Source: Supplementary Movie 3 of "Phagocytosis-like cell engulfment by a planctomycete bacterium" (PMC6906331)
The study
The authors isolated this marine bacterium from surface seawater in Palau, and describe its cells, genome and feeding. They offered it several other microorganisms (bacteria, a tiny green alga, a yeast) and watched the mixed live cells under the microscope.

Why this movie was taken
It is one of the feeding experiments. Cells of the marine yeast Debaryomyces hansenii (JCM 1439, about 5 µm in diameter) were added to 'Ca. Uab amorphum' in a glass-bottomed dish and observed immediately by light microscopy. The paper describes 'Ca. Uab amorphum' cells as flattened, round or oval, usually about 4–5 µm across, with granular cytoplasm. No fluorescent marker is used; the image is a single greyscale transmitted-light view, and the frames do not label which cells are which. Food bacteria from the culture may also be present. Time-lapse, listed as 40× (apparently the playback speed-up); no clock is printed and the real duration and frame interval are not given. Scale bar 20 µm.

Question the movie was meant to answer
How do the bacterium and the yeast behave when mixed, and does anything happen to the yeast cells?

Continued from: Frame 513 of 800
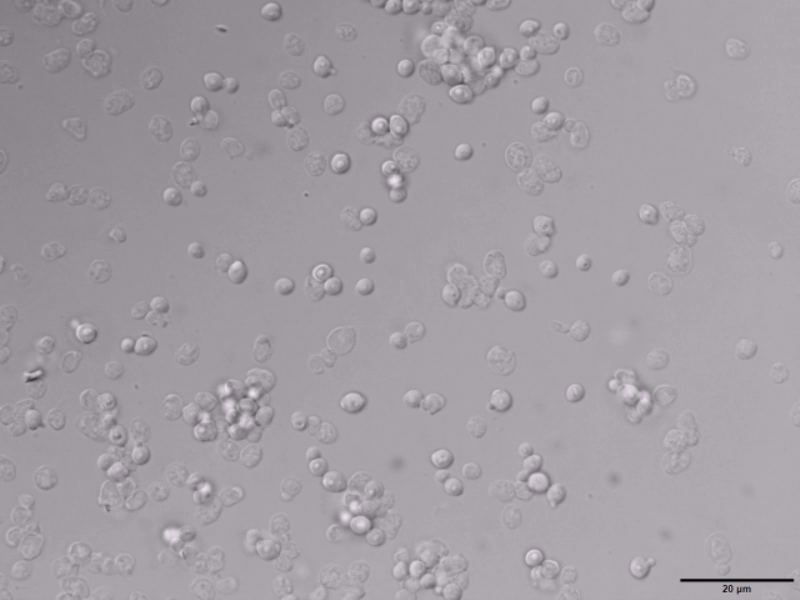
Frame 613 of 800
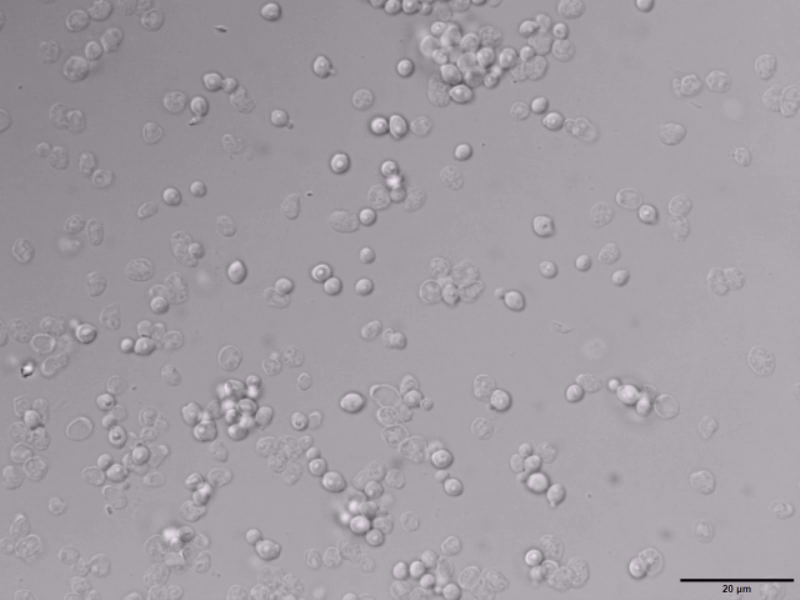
The bacteria keep crawling, gathering and letting go, but one yeast has drawn a crowd twice. Right of centre, most of the granular cells packed around it leave early in the interval, then a rosette of bacteria forms there by the end. A return to the same cell hints at local attraction or a stickier wall, although chance still fits, because bacteria also bunch near the upper left and, later, left of lower centre with no obvious yeast among them.

At the lower right, one bacterium stays against a budding yeast for much of the interval and now overlaps its bud side. This may be partial wrapping, but overlap looks the same and the mother yeast remains refractile.

Smooth, clear ovals with few granules appear around the dark particle, and one seems to move about 7 µm away. They may be bacteria in a different internal state; emptied envelopes carried along are less likely but possible. No engulfment or yeast lysis is clear.

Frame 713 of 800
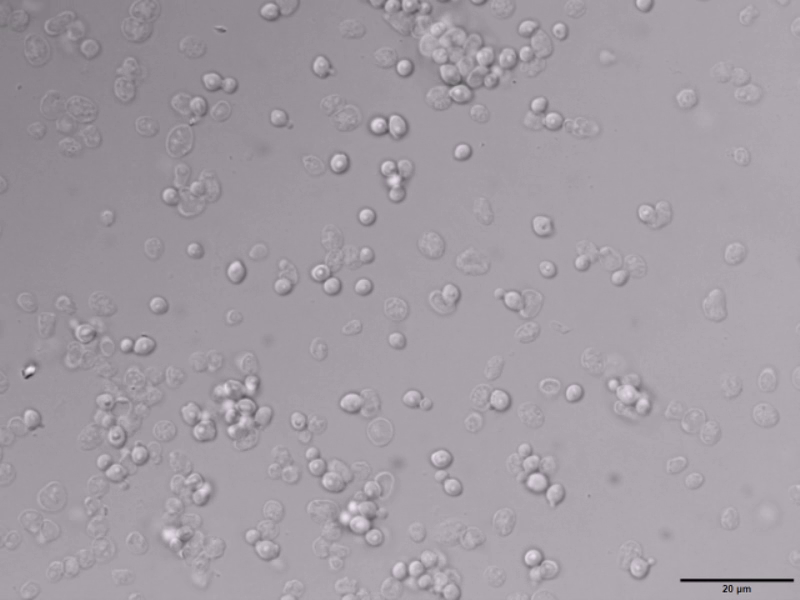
The bacteria are still only visiting the yeast, and the two strongest recent hints of commitment have faded. The yeast right of centre loses most of its rosette in stages, ending with one pale cell curved around its flank while the sphere stays put and refractile; even a twice-visited yeast does not hold its crowd. At the lower right, the bud is now exposed and intact, with a granular bacterium overlapping the mother's opposite side, so the earlier overlap was not uptake.

Midway, a chain of bacteria briefly links the large clump left of centre to an oval yeast, then breaks up, while a pale cell shifts from above that yeast to its right flank. Late gatherings form around the upper-left yeast and the lower-left column, consistent with weak, reversible adhesion.

The clear ovals have left the dark particle, and similar cells below centre change place and shape. This favours living, sparsely granular bacteria over emptied envelopes. No engulfment or lysis is evident.

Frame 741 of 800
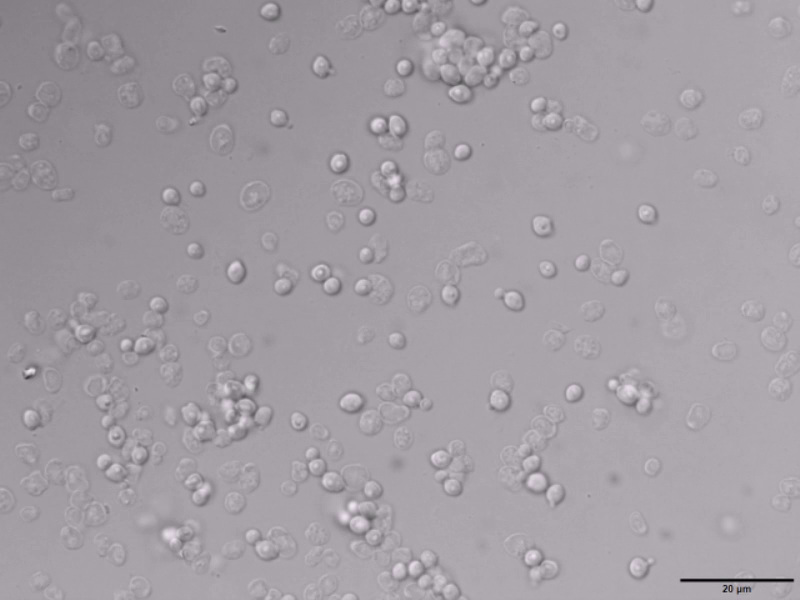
The bacteria are still letting go of yeast, and several of the closest contacts end together. Right of centre, the pale cell curved around the flank of the small-budded yeast leaves, and the yeast and bud stay put and refractile. Just left of it, a yeast partly bordered by a curved pale cell is now exposed beneath a different bacterium. At the lower right, the budding yeast has lost the bacterium over its mother cell. Moulding around prey therefore remains reversible here, probably because a soft envelope conforms to a stiff wall without sealing over it.

The upper-left crowd disperses midway, uncovering two round, unmoved yeast. Later, granular bacteria pack against a formerly bare pair below centre, and others collect around the budded-looking pair in the upper left. Each gathering forms as another dissolves, so a mobile population with weak adhesion suffices, although brief local attraction is not excluded. No engulfment or lysis is evident.

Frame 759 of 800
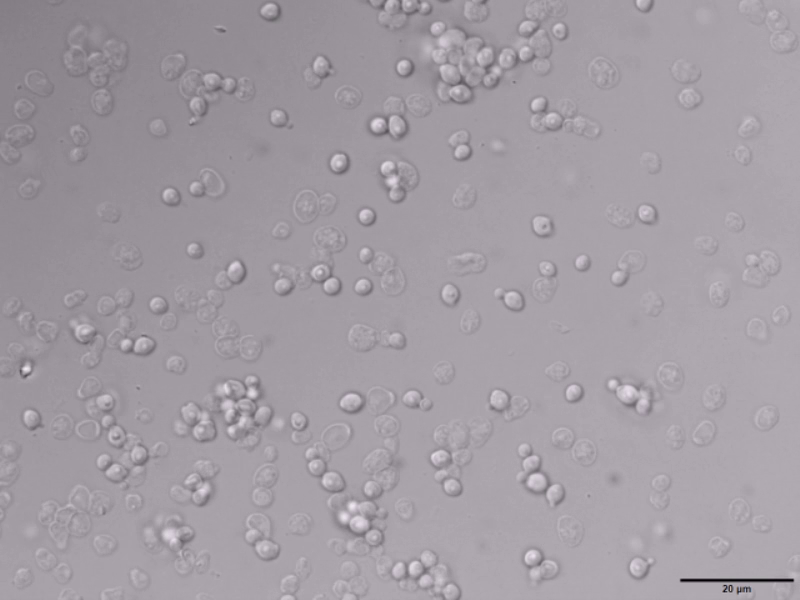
The bacteria continue to visit and release yeast, and the smooth, clear ovals now show that they are active crawlers themselves. One wedged between two yeast below centre slides about 8 µm along its neighbours and rounds from a moulded outline into a free oval. In the upper left, another travels a similar distance and ends tapered against a lone yeast. Coordinated movement and reshaping make emptied envelopes unlikely, so fewer granules may reflect a different internal state.

Right of lower centre, the crowd leaves a short yeast chain, exposing every sphere in place; the right-hand clump also loses its pale visitors. A new contact forms in the upper-centre cluster, where a bacterium stays curved along one side for roughly the second half of the interval, without enclosing any yeast. In the lower left, bacteria pack together with no obvious yeast among them, again favouring weak mutual adhesion. Exposed yeast remain refractile, with no clear engulfment or lysis.

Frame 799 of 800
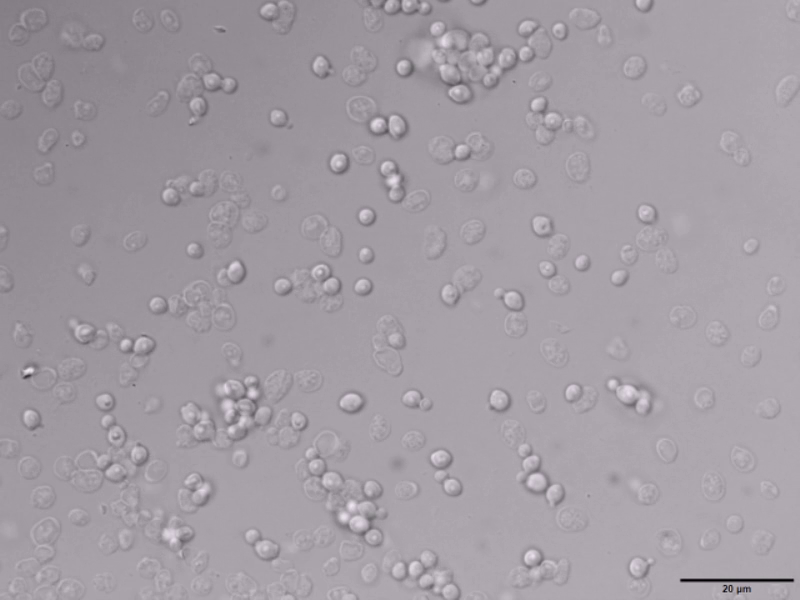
The bacteria end as they began: crawling over yeast, moulding to them and letting go. The cell curved along the upper-centre yeast cluster leaves early, exposing the same intact spheres, so this last close-fitting contact also fails to become uptake. The crowd beside the yeast right of lower centre clears too, with every sphere still in place.

New visits continue. Granular bacteria collect among three yeast left of centre late on, and two flank a lone yeast in the upper centre. A clear, sparsely granular oval slides onto the upper end of a yeast chain below centre, bends against it and stays nearby without enclosing it.

Across the movie, repeated encounters produced no clear engulfment or lysis of exposed yeast, although clump interiors remain unresolved. Gliding with weak, reversible adhesion is sufficient to explain the behaviour. Prey size, the stiff wall or missing recognition cues could each prevent uptake; this movie cannot separate them or exclude slower killing.

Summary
Two cell types with contrasting mechanics share the glass. The probable 'Ca. Uab amorphum' cells, pale and granular, glide and reshape a flexible envelope; the probable yeast, smooth refractile spheres, are non-motile and held by a stiff wall. No clock is given, so times are frame numbers. From frames 1 to 129, the bacteria redistributed, mostly touching and leaving yeast that stayed in place; a body that seemed to lie inside a bacterium proved to be a bare yeast by frame 81. Between frames 129 and 303, contact became closer in places: one large, smooth cell crawled around a strongly refracting yeast on two visits and left both times, and another cell curved along a lone yeast before leaving it bare by frame 239. A two-lobed bacterium parted at about frame 143, probably completing division. A few bacteria stayed far longer: one capped a yeast pair from about frame 80 to 253, and two sat against other yeast from near the start until about frames 330 and 405, all without uptake. From frames 303 to 799, groups repeatedly formed and dissolved, including a rosette around one yeast at frame 613 that had lost most of its members by frame 713. Bacteria also bunched without visible yeast. Gliding with mostly weak, reversible adhesion is sufficient to explain this, though brief local attraction remains possible. The motility and adhesion machinery is unseen.

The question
The movie answers in part. Mixed bacteria actively contact yeast, mould to them and leave; yeast remain passive, apart from small shifts within clumps. I saw no clear engulfment or lysis, in line with the authors' own description of this movie. The best evidence is that the isolated yeast present over the first hundred frames are still in the same places over the last hundred, plus close contacts that reversed (frames 203–239, 239–303 and 613–741), including some lasting hundreds of frames. Yeast centres brighten gradually across the whole field, mostly between frames 150 and 450, which probably reflects focus. Clump interiors, slow killing and yeast viability are unresolved. No edible prey is present here as a positive control, but the companion movies show the same species taking in a bacterium-sized body and fluorescent E. coli, so the species can engulf smaller prey. Whether the cells in this dish were feeding at the time is untested, and so are prey size, wall stiffness and missing recognition cues as reasons for failure.

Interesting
1. One bacterium travelled more than halfway around the same yeast on two visits (about frames 129–190 and 239–280), while others sat still on yeast for roughly 170 to 400 frames, and all let go. Adhesion may slide or hold during prey inspection, or the cell may simply follow an obstacle. I am fairly sure of the paths and durations, but not their purpose. Inert beads of matching size, isolated yeast walls and adhesion-force measurements would test this.

2. Smooth, sparsely granular ovals became conspicuous around frame 613 and later crawled and reshaped; at least one similar cell was present at frame 1. They may represent a different nutritional state or another cell type. I am fairly sure they are living, but unsure of their identity or whether they increased. Species-specific FISH, storage-granule stains and tracking of fed and starved cells would help.

3. Necks between bacteria had at least two origins. The two-lobed cell that parted at about frame 143 resembles the surface-pulled division reported for this species (PMC11481906), whereas the flask-shaped cell at frames 405–415 was one of two already separate cells joined by a tether that snapped. I am fairly sure of the tether and moderately sure of the division. Membrane and DNA stains on single tracked cells would separate division from tethering.

4. Bacteria gathered repeatedly with one another and around a dark particle, which they probably turned. Weak mutual adhesion, local chemical cues or chance could explain this. I am confident that groups form, but not that they exceed chance. Tracking against randomised paths, with bacteria alone, beads or local chemical gradients, would separate these.

